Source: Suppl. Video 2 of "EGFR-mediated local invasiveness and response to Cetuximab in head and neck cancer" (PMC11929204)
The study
The authors embed spheroids of human carcinoma cell lines in type I collagen, treat them with EGF with or without inhibitors such as the anti-EGFR antibody Cetuximab, and film them.

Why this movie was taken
It shows a dual-core spheroid of FaDu (hypopharyngeal carcinoma) cells, built from an inner core of cells stably expressing Dendra2 (green fluorescent protein, here unconverted) surrounded by wild-type, non-fluorescent FaDu cells. Green therefore marks cells that began in the core, and their descendants. Treatment is most likely high-dose EGF (9 nM) alone, in serum-free medium. Left panel: green fluorescence; middle: phase contrast; right: merge. Widefield time-lapse, one frame every 20 min; printed clock 00:00 to 48:00 h. No scale bar.

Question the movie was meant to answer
How do the core cells and the outer-layer cells of the spheroid behave over time under this treatment, and do the two populations differ?

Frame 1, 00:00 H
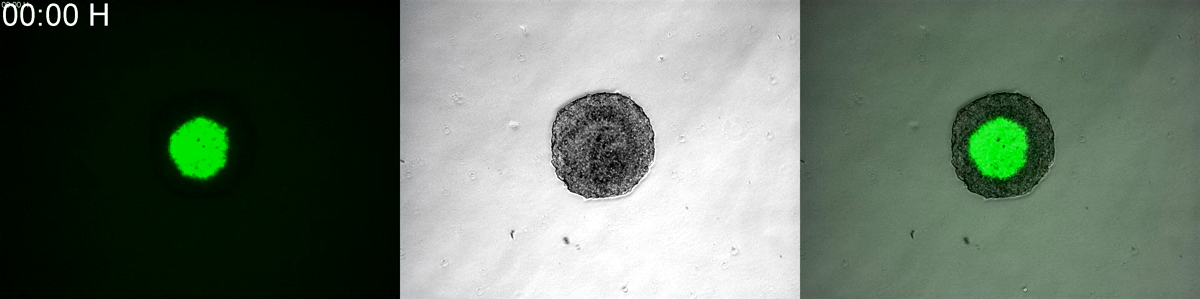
The spheroid is a small model tumour of FaDu carcinoma cells, an epithelial line whose cells normally hold together through E-cadherin junctions. It has two layers of the same cell line: a core expressing Dendra2 and a shell of wild-type cells. Dendra2 therefore records a cell's starting position, not a different cell type. Only shell cells touch the surrounding collagen I, where integrins can grip fibres, and they should meet EGF first; core cells touch mainly other cells and probably get less oxygen, nutrient and ligand. In other work on head and neck carcinoma cells, strong EGFR signalling with sustained ERK activity loosens junctions and promotes a partial epithelial-to-mesenchymal transition and invasion, whereas weaker signalling favours proliferation. The movie asks whether, under what is probably high EGF, position decides which cells invade, and whether core cells stay put, mix outward or follow.

At the start the spheroid is compact and non-invasive. Its rim is smooth and rounded, with no strands or single cells entering the collagen. The Dendra2 cells form one cohesive mass, a little over half the spheroid's diameter, with no labelled cells scattered through the shell, so the populations have barely mixed. A few small gaps in the core may be unlabelled or dead cells.

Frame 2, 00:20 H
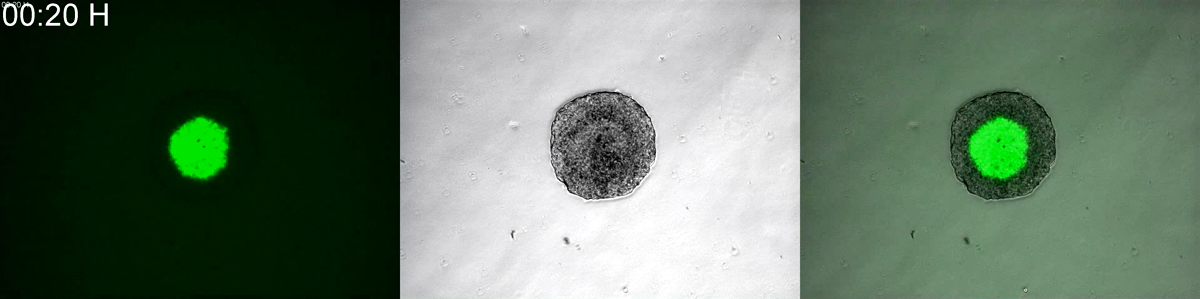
The spheroid has not visibly responded in these 20 minutes. The wild-type shell still meets the collagen along a smooth, closed rim, with no protrusions, strands or detached cells, and the Dendra2 core remains one cohesive, central mass of about the same size. The outline is at most very slightly wider, too little to tell cell spreading from a small focus shift.

This does not mean the cells are failing to sense EGF. In other epithelial cells, EGFR and ERK are phosphorylated within minutes of ligand arriving, but that step is invisible here, and ligand may still be diffusing through the collagen and shell. Invasion needs slower steps: changed gene expression (for example of EMT regulators such as Slug), weakened cell junctions, and integrin- and protease-dependent entry into the matrix, which usually take hours. The frame therefore serves as a second baseline, with both populations still where they were placed.

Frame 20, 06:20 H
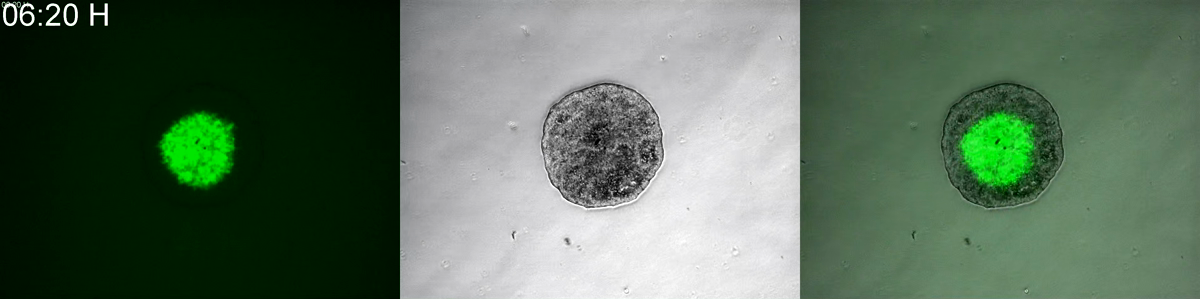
The spheroid is loosening and spreading as a whole, but it is not yet invading. Its diameter grows by about 15%, mostly in the first two hours and then more slowly. Such early, fast widening is hard to explain by division. More likely the cells relax their compaction, flatten or swell after embedding. In a companion movie, a spheroid that never invades, probably the untreated control, widens by about a tenth over the same hours, so most of this step does not seem to need the invasive response; EGF-driven weakening of junctions may add the rest. The slight widening noted at 00:20 was probably the start of this.

The Dendra2 core widens by roughly a fifth, so the inner cells take part too. Its edge becomes ragged and its signal patchier, probably because core cells are packed less tightly. A weakly invading companion core also becomes patchier over these hours and stays in place, so this is not yet evidence of mixing, and no labelled cell has entered the outer shell. The shell stays about equally thick and meets the collagen along a smooth, closed edge, so its outer cells still hold together. Dark, granular patches in the shell may be dying or loosened cells.

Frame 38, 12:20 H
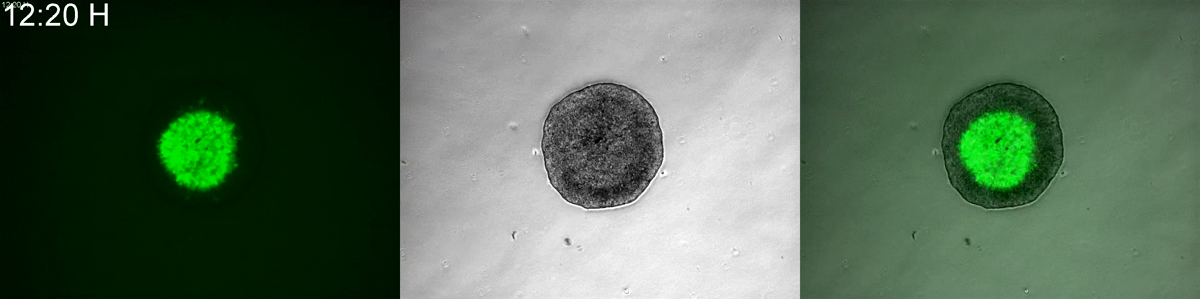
The first cells now leave the spheroid, and they probably come from the wild-type shell. At 09:40 a small process pushes out of the previously closed rim, and by about 10:40 it sits as a separate body just outside; from 11:40 a second body emerges on the opposite side and by 12:20 lies off the rim. Neither carries detectable Dendra2, and the collagen there was empty before, so they are probably shell cells starting to invade singly, although extruded dying cells would look similar. Their delay of many hours fits a need for new gene expression and matrix entry.

The spheroid itself has stopped widening, which supports early relaxation rather than growth. Its dark, granular patches even out into a more uniform texture, so they were more likely uneven packing than spreading death; shell cells have probably rearranged and re-spread against each other.

The Dendra2 core stays cohesive and widens only slightly more. From about 11:20, however, a few faint labelled specks lie in the shell just beyond its edge, possibly the first core cells or fragments moving outward.

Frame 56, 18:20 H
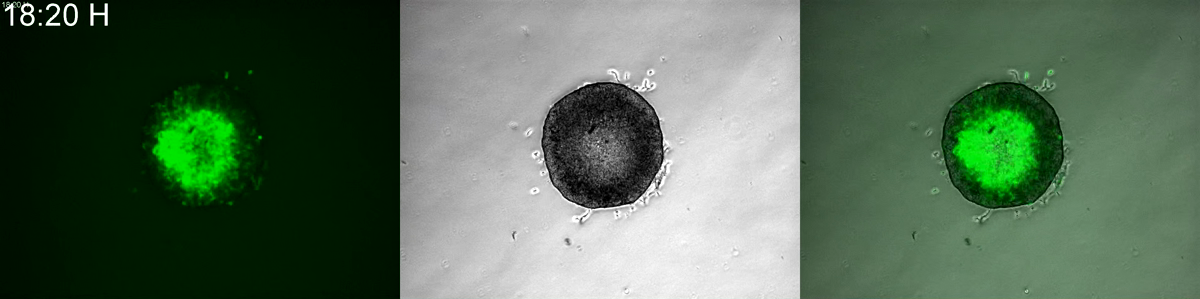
The spheroid now switches to invasion, and core cells are among the early leavers. From about 13:00, and faster after 16:20, rounded and elongated cells emerge around much of the rim, singly or in short rows. The second body to leave moves about a quarter of a spheroid radius away, then comes back to the rim by about 17:20, so it is probably a live migrating cell rather than an extruded dead one; the first stays close to where it emerged. The main outline barely widens, suggesting that cells leave individually rather than the mass expanding.

Dendra2 cells scatter outward at the same time. The specks that lay beside the core around 12:20 can be followed outward: one reaches the rim by about 14:00 and lies outside it by 15:00, and by 15:40 three labelled bodies, each matching a cell in phase contrast, sit just outside. Another labelled cell covers the outer fifth of the radius in a little over two hours, too fast for displacement by division; weakened junctions and increased motility, plausibly EGF-driven, fit better. Widefield imaging cannot show whether these cells cross the shell or pass over it.

The centre grows paler as its Dendra2 weakens and becomes patchier, probably because the core is thinning. Most escaping cells still appear unlabelled, so shell cells probably supply the majority, but core cells trail the very first escapees by only about four to five hours.

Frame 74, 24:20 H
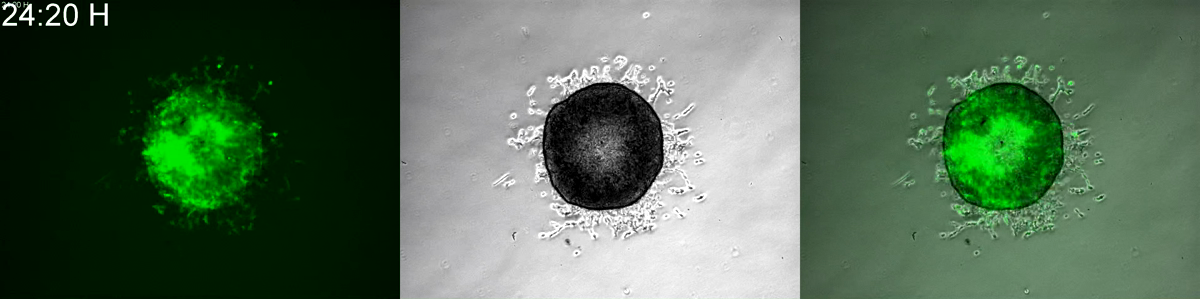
The spheroid is now invading around its whole perimeter, and the layered arrangement of core and shell is breaking down. The sparse escapees of 18:20 become a crowded halo of mostly separate cells, many of them elongated and pointing outward, and the farthest lie nearly a spheroid radius beyond the rim. The main body keeps its size, so the lost cells are either a small fraction or partly replaced by division.

Dendra2 cells spread through the shell and reach most of the rim by about 22:20–23:20, and many labelled, often elongated cells now lie in the collagen. Core cells have therefore also become motile and invasive, consistent with EGF acting throughout the spheroid, or with core cells responding once they reach the edge. Some labelled cells are already near the front, but many invaders show no detectable Dendra2, so both populations contribute.

The core disperses unevenly: a dense mass persists on one side while the rest dims, probably because cells are leaving or intermixing there.

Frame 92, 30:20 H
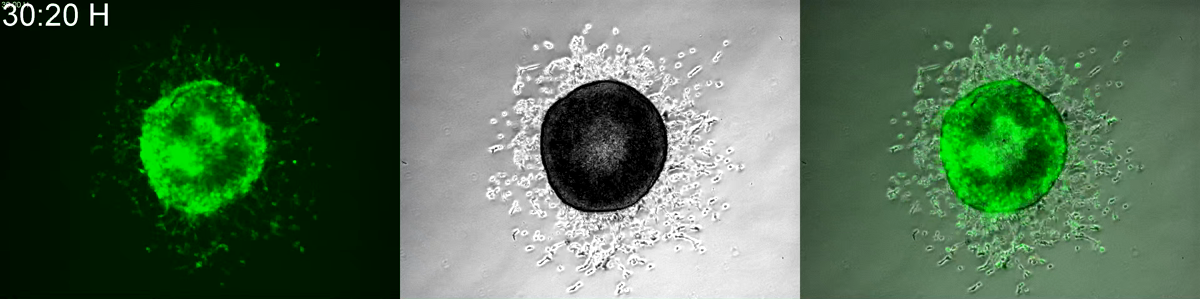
The core cells are now relocating to the spheroid's surface while invasion continues. Dendra2 builds up along the rim first beside the dense core remnant and on the flank next to it; the far side lags by several hours, and by about 28:20 the labelled cells form a nearly continuous ring that is still thinnest there. Between ring and core, patches grow dimmer and the remnant shrinks into separate lobes. Filling from the nearest reservoir while that reservoir shrinks suggests outward migration and retention at the edge, probably helped by better access to EGF, oxygen and collagen. Departure of wild-type shell cells could also expose labelled cells, and growth or brighter Dendra2 at the oxygenated rim could contribute. The dim patches may hold wild-type cells that moved inward, or dying cells.

The halo thickens and its front advances steadily, with the farthest cells now about one and a half spheroid radii beyond the rim. Labelled cells occur throughout it, often faintly, so core-derived invaders are easily undercounted. The main body nevertheless widens by roughly 4%, so loss of cells is not shrinking it; proliferation or further loosening probably compensates.

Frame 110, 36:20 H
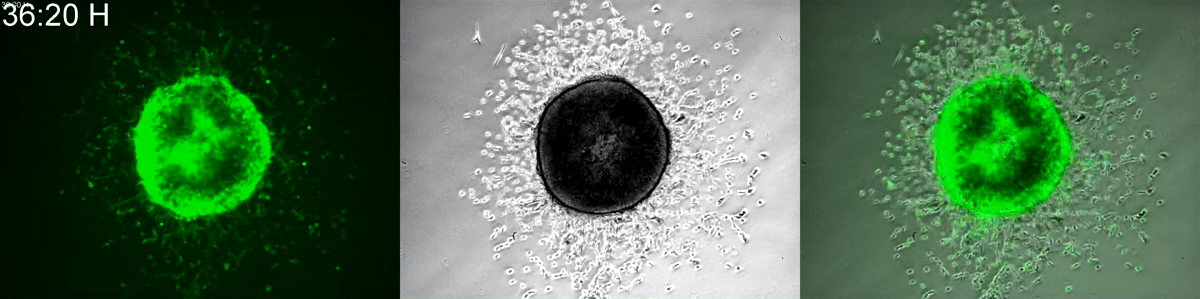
The rim is becoming a core-derived outer layer as the spheroid keeps shedding single cells. The Dendra2 ring brightens and thickens outward while the dim patches stay dark. The central lobes brighten too without losing area, so they are probably not the ring's main source now. Rising Dendra2 in every labelled cell could explain part of this, because patches without labelled cells would stay dark anyway, and the core of a weakly invading companion spheroid also brightens over these hours while staying put. Division and continued arrival or retention of labelled cells probably add to the ring. In other work, EGF-treated FaDu cells at the invading edge carry less of the proliferation marker Ki67 (PMC9454230), which argues against division being the whole story. Still, the main body widens another 5% or so despite its losses, which favours some proliferation or further loosening.

Short labelled spikes fringe the rim, suggesting that core-derived cells are entering the collagen. Invaders spread farther apart, many as separate short or rounded bodies, and the front reaches the edges of the field, so its full extent is no longer measurable. Both labelled and apparently unlabelled cells remain in the halo.

The dim patches hardly move, suggesting stable wild-type clusters or dead, poorly supplied regions rather than active mixing.

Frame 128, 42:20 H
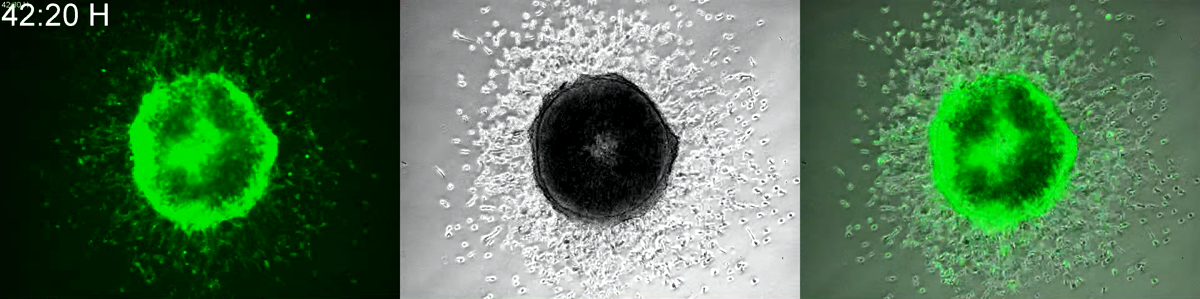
The core-derived outer layer is now bulging outward while single-cell invasion continues. The main body widens by roughly another 8%, and its round outline becomes angular. From about 38:20 one side pushes out, sharpening into a blunt, Dendra2-filled corner by 40:20. In phase contrast a paler margin appears outside the dark mass, so the edge is probably thinning or loosening as cells spread. Because this expansion is slow and uneven, it probably combines local division with rim cells pulling on collagen and advancing together. No strand has yet extended from the corner, so calling it collective invasion would be premature.

Labelled, often elongated cells become more conspicuous just outside the rim, supporting continued exit of core-derived cells, although brighter Dendra2 could contribute. Apparently unlabelled invaders persist farther out.

Inside, the central lobes brighten, widen and fuse into one mass, and the darkest parts of the dim patches shrink by about a third while staying in the same places. The core is therefore no longer emptying. Labelled cells may be growing or accumulating Dendra2 there, or moving back into the dim patches; blurred light from labelled cells above and below could contribute, so the movie cannot separate these.

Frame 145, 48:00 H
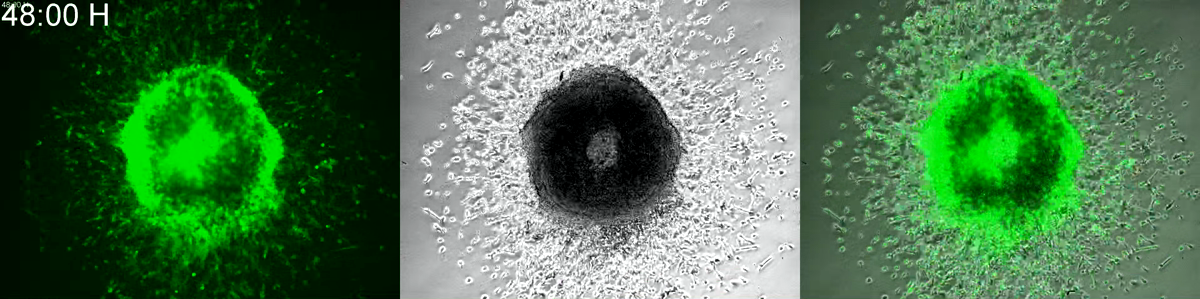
The core-derived outer layer now gives way on one side and disperses into the collagen. Away from the earlier corner, the rim first pushes out as a compact Dendra2-filled wedge, clearest at 44:20–45:20. From about 46:00, and faster by 47:00–48:00, the wedge frays into loosely packed, often radially aligned labelled cells, while the dark edge in phase contrast dissolves. Cells there have probably lost cohesion and pulled into the matrix, plausibly through EGF-driven junction weakening. The bulge therefore breaks up rather than extending as a strand, and the outer layer seen at 36:20 was only temporary here.

Elsewhere the rim stays denser and the earlier corner blunt, so the release is local. The body still widens by roughly 8–9%. The central mass keeps its place and continues to brighten and spread slightly, while the dim patches fill in to about half their area at 42:20, so the inner pattern is being blurred by growth, brighter Dendra2 or renewed mixing.

Over 48 h, two apparently wild-type shell cells left first, but core cells began to follow within about five hours, then occupied the rim and invaded in growing numbers. Starting position seems to set a short head start more than the capacity to invade.

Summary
The spheroid is a model tumour in which a Dendra2-expressing core and a wild-type shell come from one carcinoma line, so the label records starting position. Probably under high EGF, it first loosens: by 06:20 it is about 15% wider with a closed rim, too early and fast for division alone; a non-invading companion spheroid also widens by about a tenth. An apparently unlabelled process breaks the rim at 09:40, a lag consistent with slower changes in gene expression, junctions and matrix entry. Core cells scatter into the shell from about 11:20–12:20, and the first labelled bodies lie in the collagen by 15:00–15:40. Invasion accelerates after 16:20, mostly as separate cells. By 24:20 invaders surround the spheroid and the two layers are mixing. A nearly continuous Dendra2 ring forms by 28:20, filling first beside the core remnant, and thickens by 36:20, probably through arrival, retention, local division and brighter Dendra2. The body keeps widening despite shedding cells. After 36:20 the central lobes brighten and fuse and the dim patches partly fill in. From about 46:00 part of the rim loses cohesion and disperses.

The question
The movie answers this partly. Both populations become motile and invade; they differ mainly in a short head start and in route. Apparently wild-type shell cells leave first (09:40–12:20). Core cells are compact until about 11:00, lie outside by 15:00–15:40, reach most of the rim by 24:20 and dominate it by 36:20 and 48:00; detectable Dendra2 covers about a tenth of the invading-cell area at 18:20, a quarter at 24:20 and nearly half at 48:00, though brighter Dendra2 may inflate the rise. Their delay may reflect distance from the collagen or later access to ligand, rather than lower invasive capacity. Absence of Dendra2 is weak evidence of shell origin, because faint labelled cells can be missed and widefield imaging blurs depth.

The paper's companion movies help. One shows this spheroid beside another that sheds no cells in 48 h and a third that sheds far fewer; in the third, also built with a Dendra2 core, the core stays compact and only a few labelled cells reach the rim or collagen. Core dispersal therefore goes with strong invasion and is not the default of a layered spheroid. The panels are not labelled; they are probably untreated and reduced EGFR signalling, so attribution to EGF remains likely rather than shown, from one spheroid each.

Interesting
First, the core population ends up enriched at the rim, partly inverting the original layering. Wild-type cells may leave preferentially, or core-derived cells may divide, brighten or be retained there. The enrichment is clear (36:20, 48:00), its cause uncertain. Swapping the label to the shell and tracking nuclei in 3D, with a division marker, would test this.

Second, dim patches between rim and central lobes form by 30:20, are widest around 32:00–36:20, then shrink to well under half by 48:00 without moving. They could be wild-type clusters, dead regions or areas of low Dendra2, later invaded or overlain by labelled cells. I am confident of their position and shrinkage, but not of what they are. Labelling the wild-type cells in a second colour, with death and hypoxia dyes, would separate these options.

Third, the rim gives way locally after 46:00 while neighbouring rim stays dense. Junctions or collagen may weaken there first; a focus change could contribute, so confidence is moderate. Live E-cadherin and collagen reflection imaging across replicate spheroids, with protease inhibition, would test this.

